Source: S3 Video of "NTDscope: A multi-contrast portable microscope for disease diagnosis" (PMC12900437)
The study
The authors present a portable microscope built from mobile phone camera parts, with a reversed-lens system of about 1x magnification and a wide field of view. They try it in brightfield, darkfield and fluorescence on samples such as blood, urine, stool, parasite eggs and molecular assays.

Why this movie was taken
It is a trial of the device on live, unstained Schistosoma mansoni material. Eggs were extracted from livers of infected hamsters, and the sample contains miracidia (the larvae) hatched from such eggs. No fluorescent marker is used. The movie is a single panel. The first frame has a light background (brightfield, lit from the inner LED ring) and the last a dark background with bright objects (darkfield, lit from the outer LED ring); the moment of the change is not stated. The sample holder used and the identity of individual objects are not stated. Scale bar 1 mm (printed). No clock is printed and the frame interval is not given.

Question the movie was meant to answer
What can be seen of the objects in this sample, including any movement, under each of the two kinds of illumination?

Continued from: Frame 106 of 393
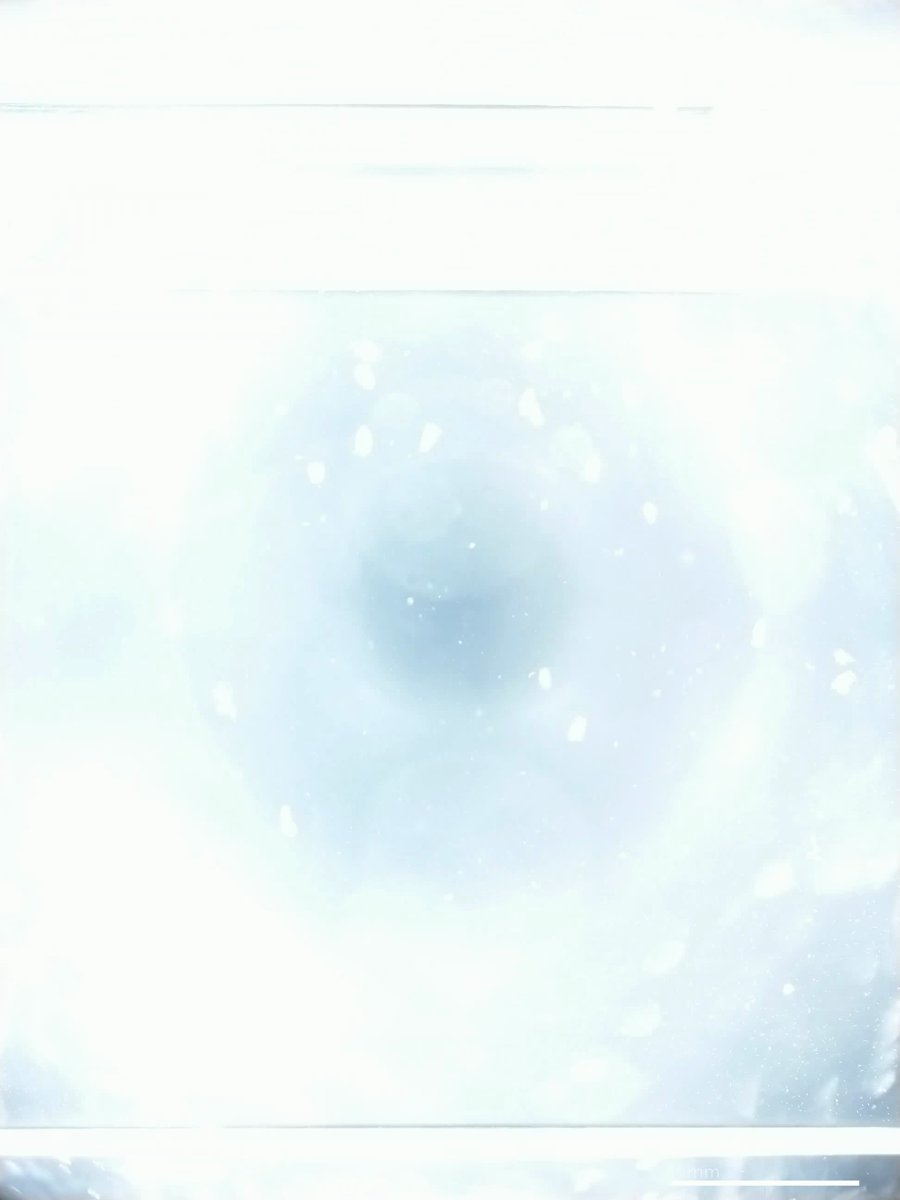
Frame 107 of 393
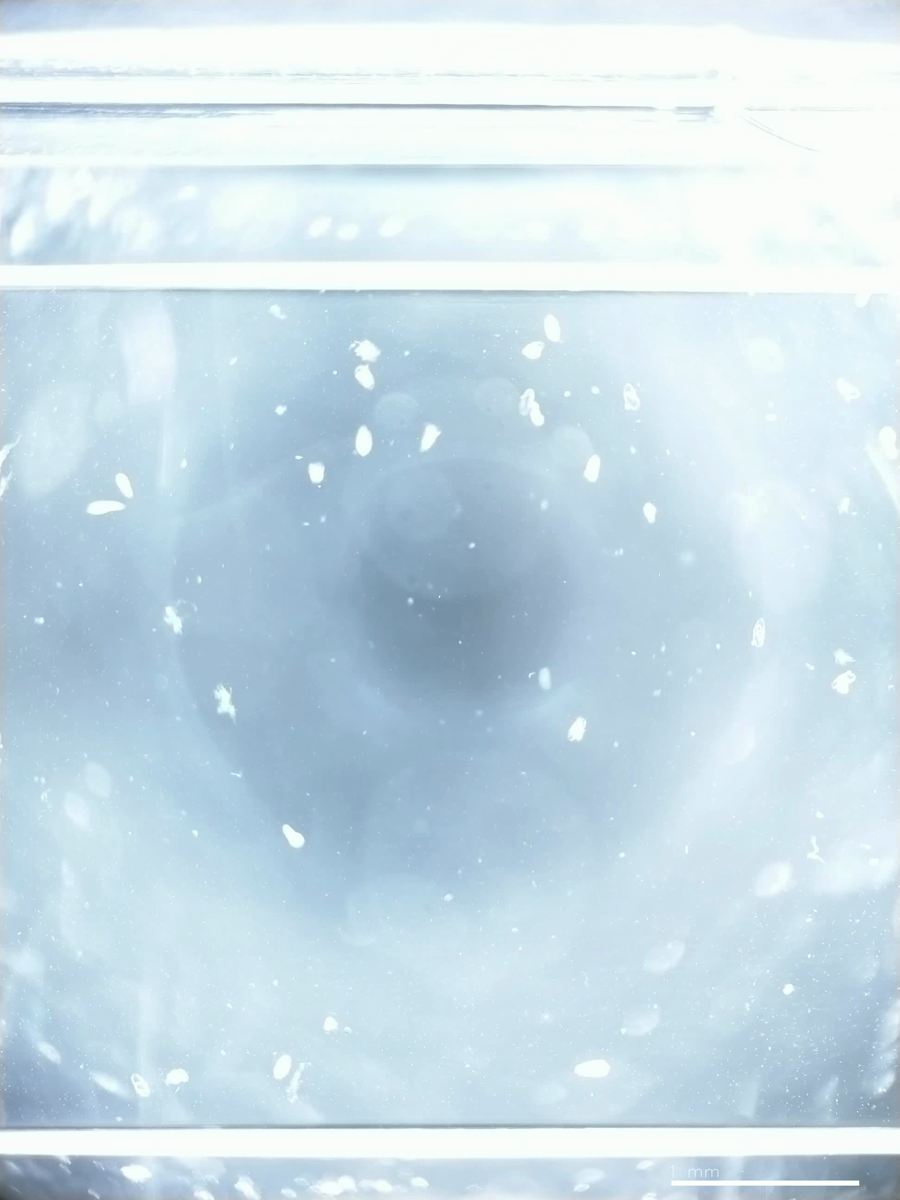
The turning miracidium is still curving as it swims. Its axis swings roughly another 20–30° in the same sense while its centre advances about 0.08 mm, with the broad end leading and the ragged clumps and resting ovals holding position. Ciliary propulsion therefore probably continues while the body wall steers, although neither muscle action nor ciliary beating is resolved.

The two elongated, filled bodies lying almost end to end are probably the two fast miracidia, now out of the glare. That water was empty two frames ago, and they lie about 0.37 and 0.32 mm from where the fast larvae were, roughly ahead of each one's heading. They therefore swam on through the change of light. The distances amount to three or four usual steps, so the record probably skipped moments here; a sprint triggered by light is not needed to explain them.

The lower exposure also separates the resting bodies better. Several show a bright outline around a dim or patchy centre, strengthening the case for emptied or degenerating eggs; others scatter throughout, as tissue-filled eggs or inactive larvae would. One ragged body has a faint, thin-walled loop beside it, perhaps a torn shell or liver remnant.

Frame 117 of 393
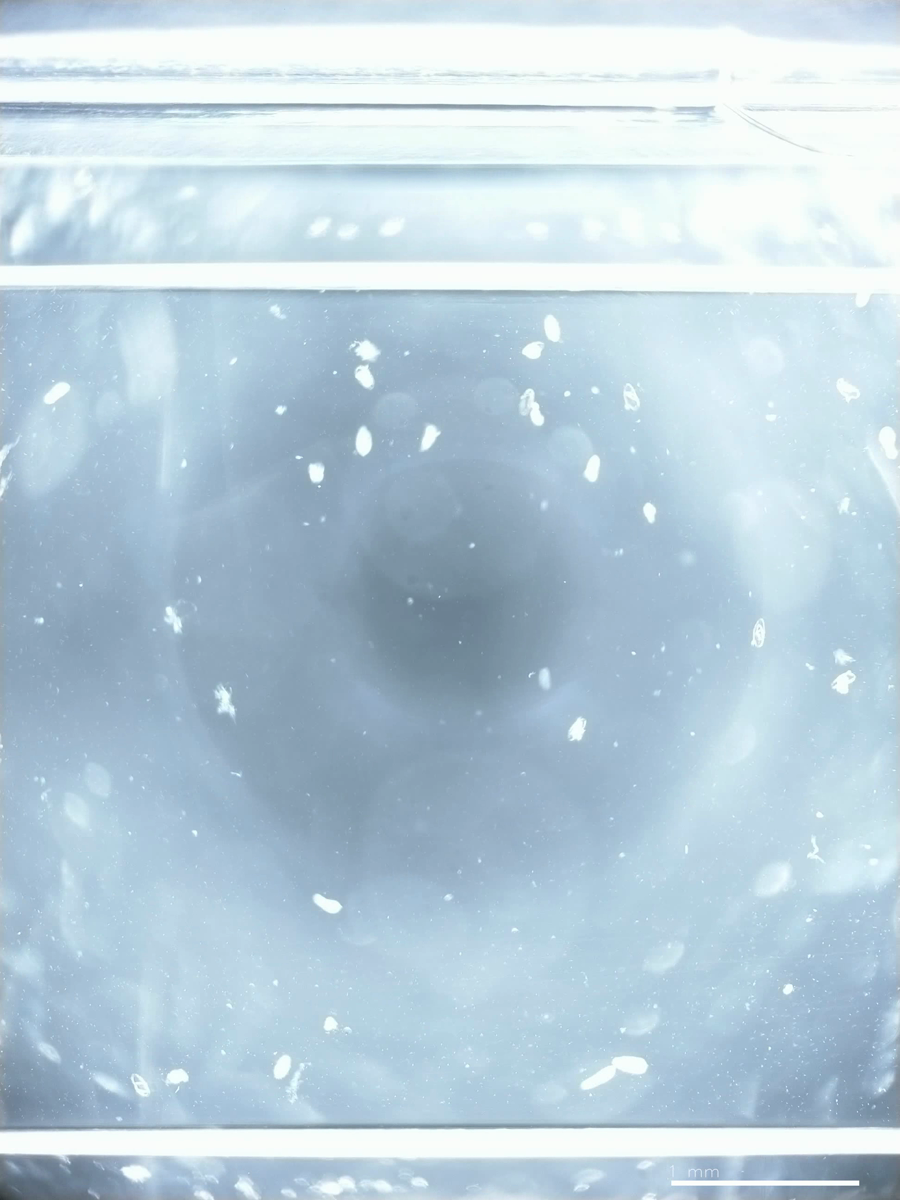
The two fast miracidia swim off on different headings after the change of light. One leaves the view at about 0.11 mm per frame; the other wheels through a tight loop in open fluid, averaging about 0.12 mm per frame along its path. Such divergent courses give no sign of a shared phototactic response, though ten frames are few.

The turning larva pivots almost in place at first, moving only about 0.07 mm in five frames while it shortens, rounds up and bends. It then lengthens and swims away on a new heading at roughly 0.1 mm per frame, partly because its largest step may span a skipped moment. Muscle contraction during reduced ciliary thrust would explain this, but a body tilted end-on would also look round.

Near the far edge, a plump larva, perhaps the earlier creeper, advances steadily at only 0.02 mm per frame. A faster one emerges from beside that wall and ends almost touching it, probably by chance. The other ovals and the ragged clumps remain still, so no bulk current carries these animals.

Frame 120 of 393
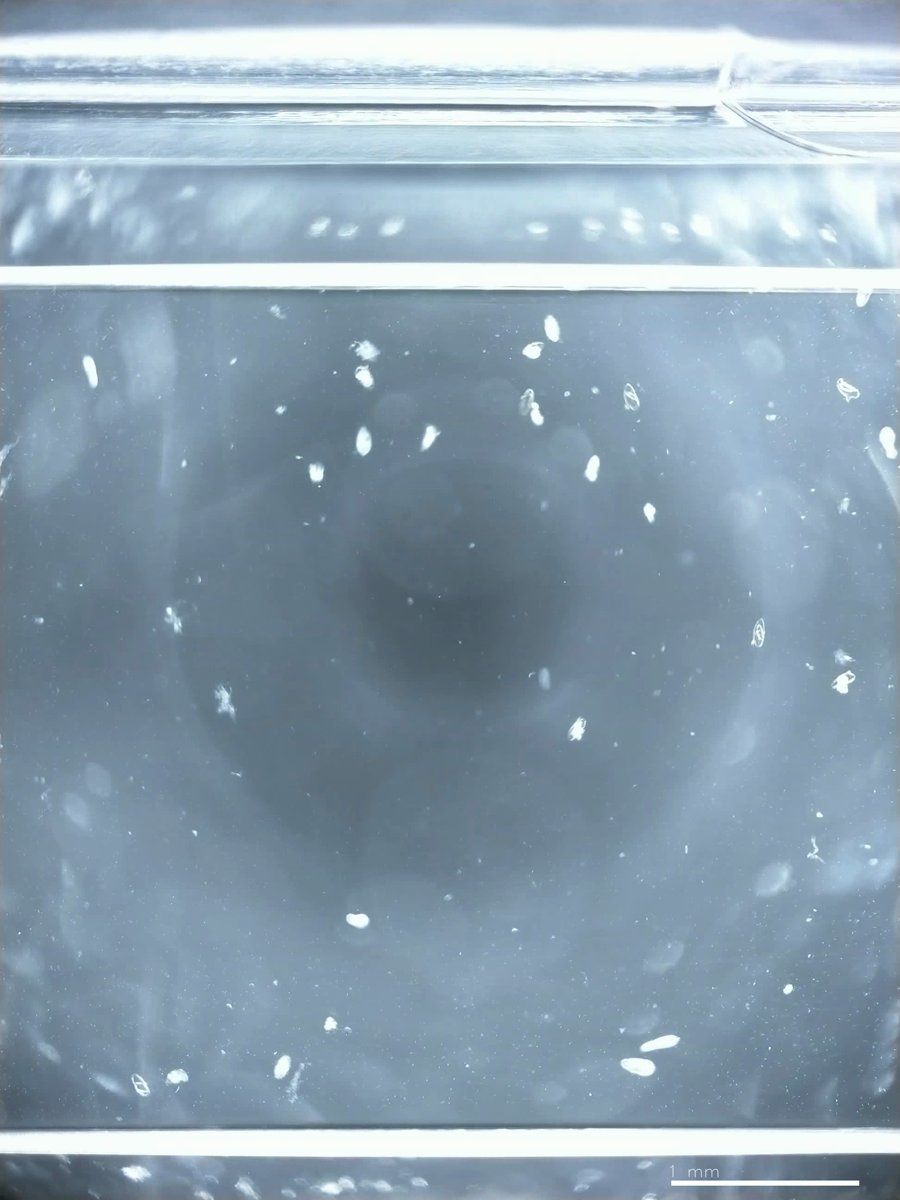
The larvae show two behaviours at once: one cruises straight past a neighbour while two others turn, only one of them slowing clearly. The slender, fast miracidium overlaps the plump creeper, then emerges beyond it on nearly the same course. It neither stops nor visibly pushes the creeper, which keeps to about 0.015 mm per frame, so they probably passed at different depths. This supports a chance encounter over attraction.

All three faster larvae make a step about twice as long in the first of these frames, which a skipped moment explains better than a shared burst. Allowing for that, the larva near one side keeps a fairly steady 0.06–0.07 mm per step while its body curls and its axis swings through large angles, so it steers without braking. The larva in open fluid does slow, from about 0.07 to 0.025 mm per step, as it shortens and bends. Muscle steering can thus go with either maintained or reduced ciliary thrust, though tilting could add to the shortening.

Resting ovals stay put; falling exposure shows more folded, bright-edged outlines among them, consistent with emptied or collapsed eggshells.

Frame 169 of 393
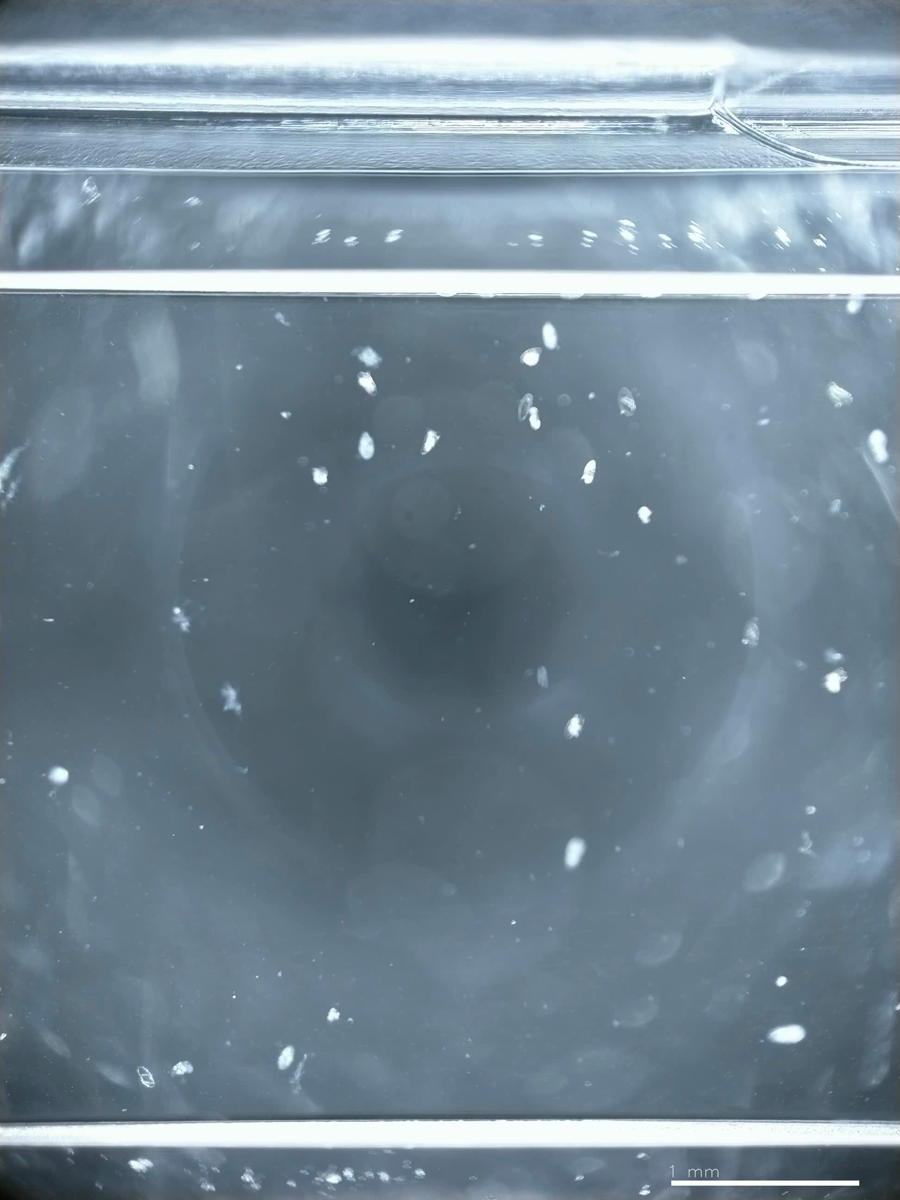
The miracidia are still searching on independent courses, about 65 frames into darkfield, with no common direction to suggest a light response. One larva enters and crosses almost the whole chamber on a nearly straight diagonal, about 4.5 mm at an average near 0.15 mm per frame. It passes close to a resting oval and over or beside a ragged clump without stopping, then slows to roughly half that speed and looks rounded. The larva in open fluid runs on, nearly stalls for about a dozen frames while its axis swings, gaining only about 0.2 mm, then swims back at 0.05–0.08 mm per frame. Another turns back near the wall opposite the far edge and leaves the view.

The plump creeper never turns or speeds up, holding about 0.016 mm per frame on a nearly straight path for 49 frames. So steady a pace suggests persistently weak ciliary thrust, perhaps from damage, exhaustion or drag against the floor, rather than a pause. Resting ovals and clumps stay put. A focus shift softens their outlines and may exaggerate the larvae's rounding.

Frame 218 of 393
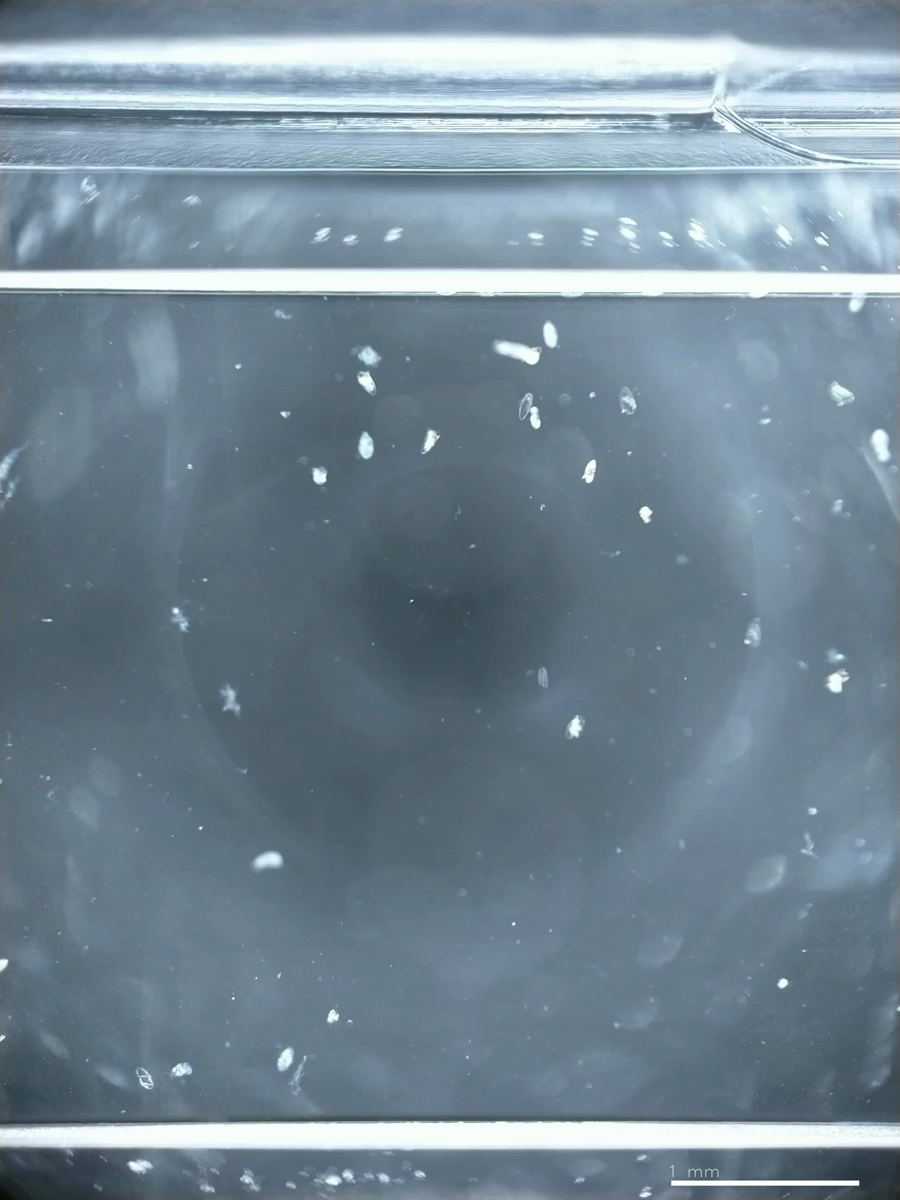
The miracidia keep searching independently, each at its own pace. The open-fluid larva moves only about 1.6 mm net along a winding path roughly twice as long. Allowing for skipped moments, it cruises at 0.05–0.07 mm per step and slows to 0.02–0.035 when it rounds up to little more than half its length and swings its axis, then lengthens and picks up again. Across the interval shorter means slower. This fits intermittent or redirected ciliary thrust with muscular turning, though a body tilted in depth would look both shorter and slower. Such a local path might be area-restricted searching, but no snail cue is known here.

By contrast, the creeper holds about 0.017 mm per frame until it leaves the view, further evidence of persistently weak propulsion. The fast diagonal swimmer has gone too. A new larva appears near the wall opposite the far edge, covers about 1 mm in eight frames, and now overlaps a resting bright-rimmed oval; contact or simple overlap at another depth cannot be separated. That oval stays put. As focus recovers, more of its neighbours show bright outlines, supporting empty or degenerating eggs, and one filled oval shows a small side projection near its end, perhaps the lateral spine.

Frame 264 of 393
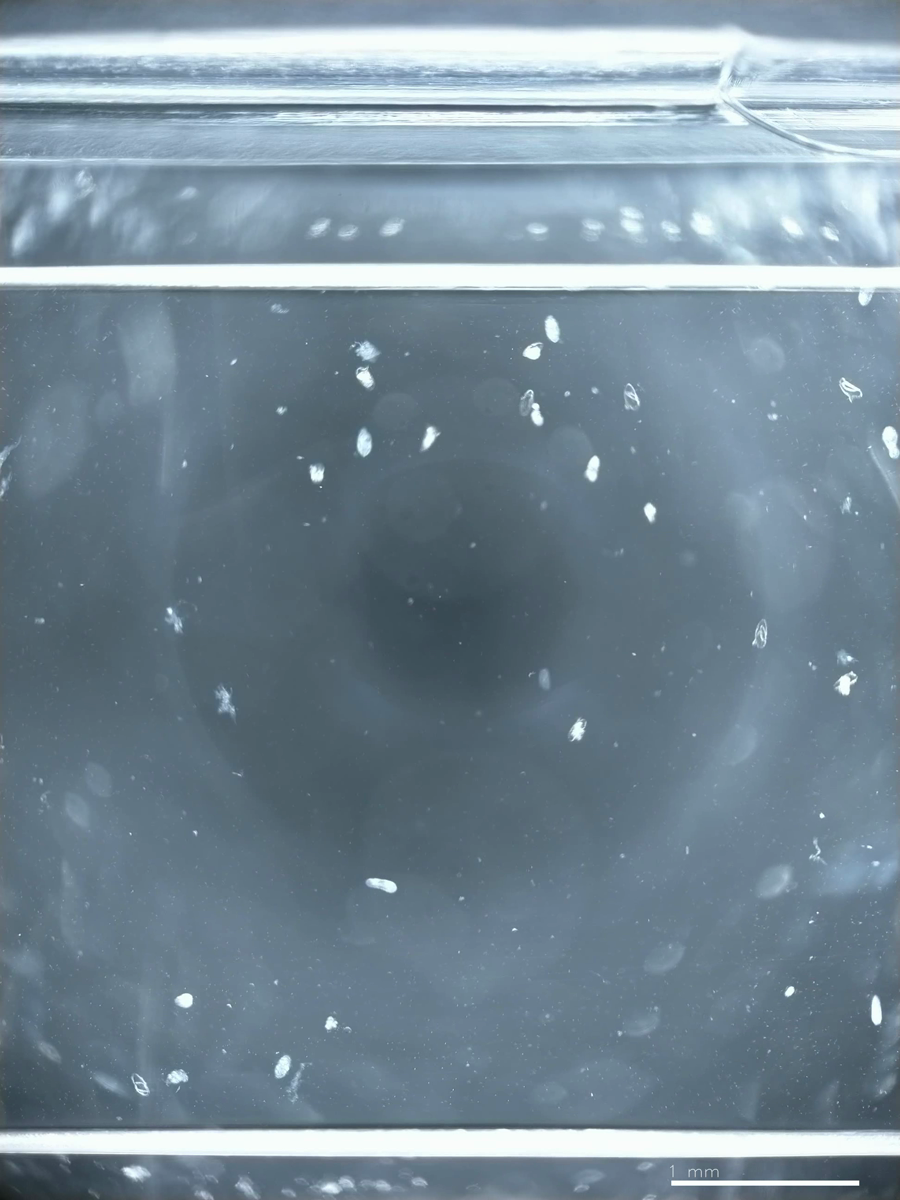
The miracidia keep two contrasting search styles: long cruises and local winding. One larva enters and covers about 5.7 mm in 38 frames, averaging near 0.15 mm per frame. It crosses the chamber almost straight, bends sharply and heads for the far edge, passing a resting oval that never moves. The open-fluid larva travels about 3 mm but ends only 0.6 mm from its start. It slows from roughly 0.08 to 0.02–0.03 mm per step as it rounds up, doubles back, and speeds up again when it lengthens. As it shortens it also becomes slightly wider, as a contracting body would; tilting alone should leave the width unchanged, although blur could add to it. Repeated slowing with shortening therefore suggests muscular contraction together with varied ciliary thrust. A further, compact larva has entered from one side.

The larva overlapping a resting oval swam away at an average of about 0.11 mm per frame and left the oval in place, so it was neither hatching nor attached, just passing close by or at another depth.

Refocusing now shows several resting bodies as open or folded outlines beside solid neighbours. This strengthens the case for emptied shells among filled eggs or inactive larvae.

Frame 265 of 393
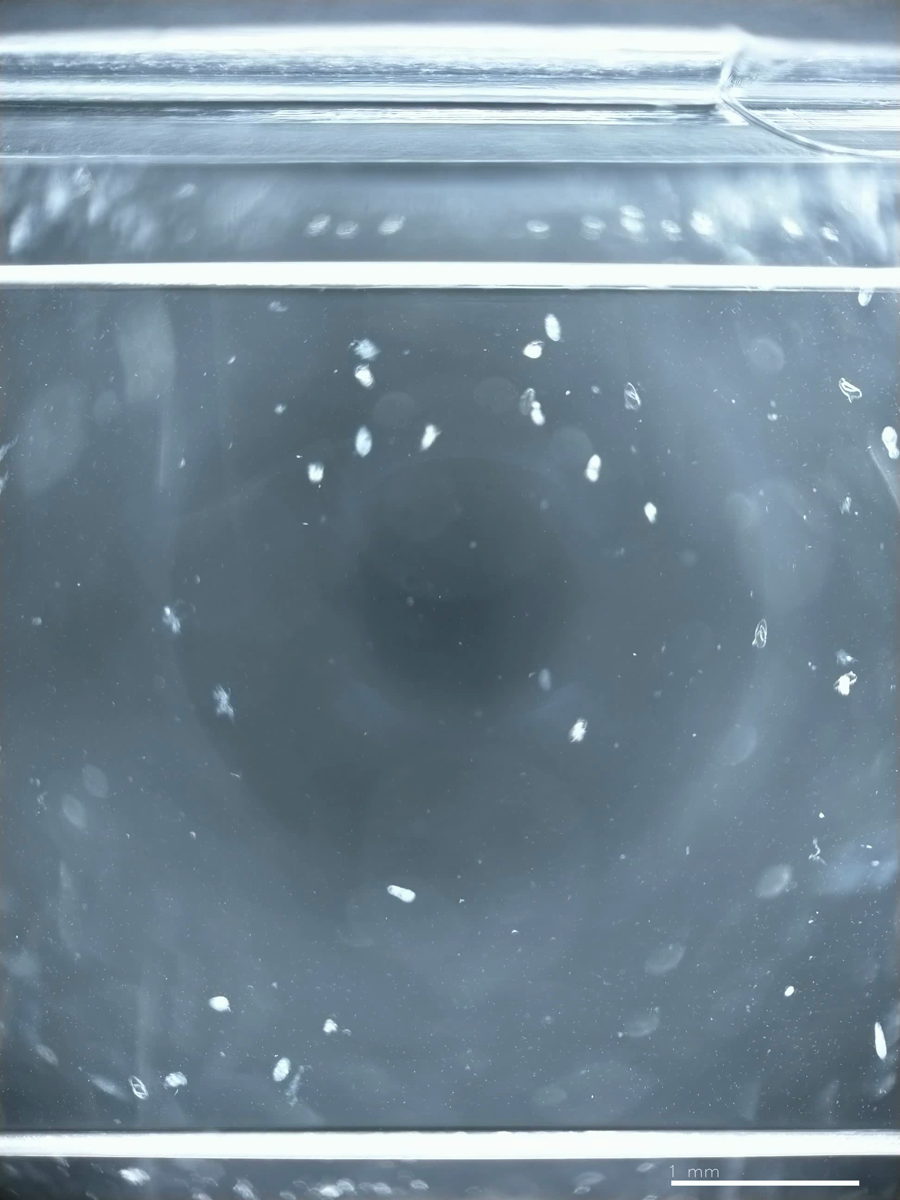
Three miracidia keep swimming on separate courses, and all three take an unusually long step together. The compact larva near the collapsed shells advances about 0.19 mm against 0.10 in the preceding frames, the slender one heading for the far edge about 0.17 against 0.12, and the open-fluid larva about 0.11 against 0.03–0.06. Animals that are far apart and on different headings would hardly sprint in the same frame, so the record most likely skipped a moment here.

The compact larva still shows that a rounded body need not be slow: it has kept about 0.10–0.12 mm per step for several frames while nearly as wide as long. It is also wider than when it entered elongated, and fast travel across the view is hard to explain if it is tilted end-on, so it is probably contracted while ciliary thrust continues. This weakens the earlier link between shortening and reduced thrust. The small point now on its side is a resting speck it has reached, not an eggshell spine.

The open-fluid larva's broad end leads as its heading swings, probably muscular steering. The differing headings again give no sign of a shared current. Neighbouring shells and clumps hold position apart from a slight shared shift.

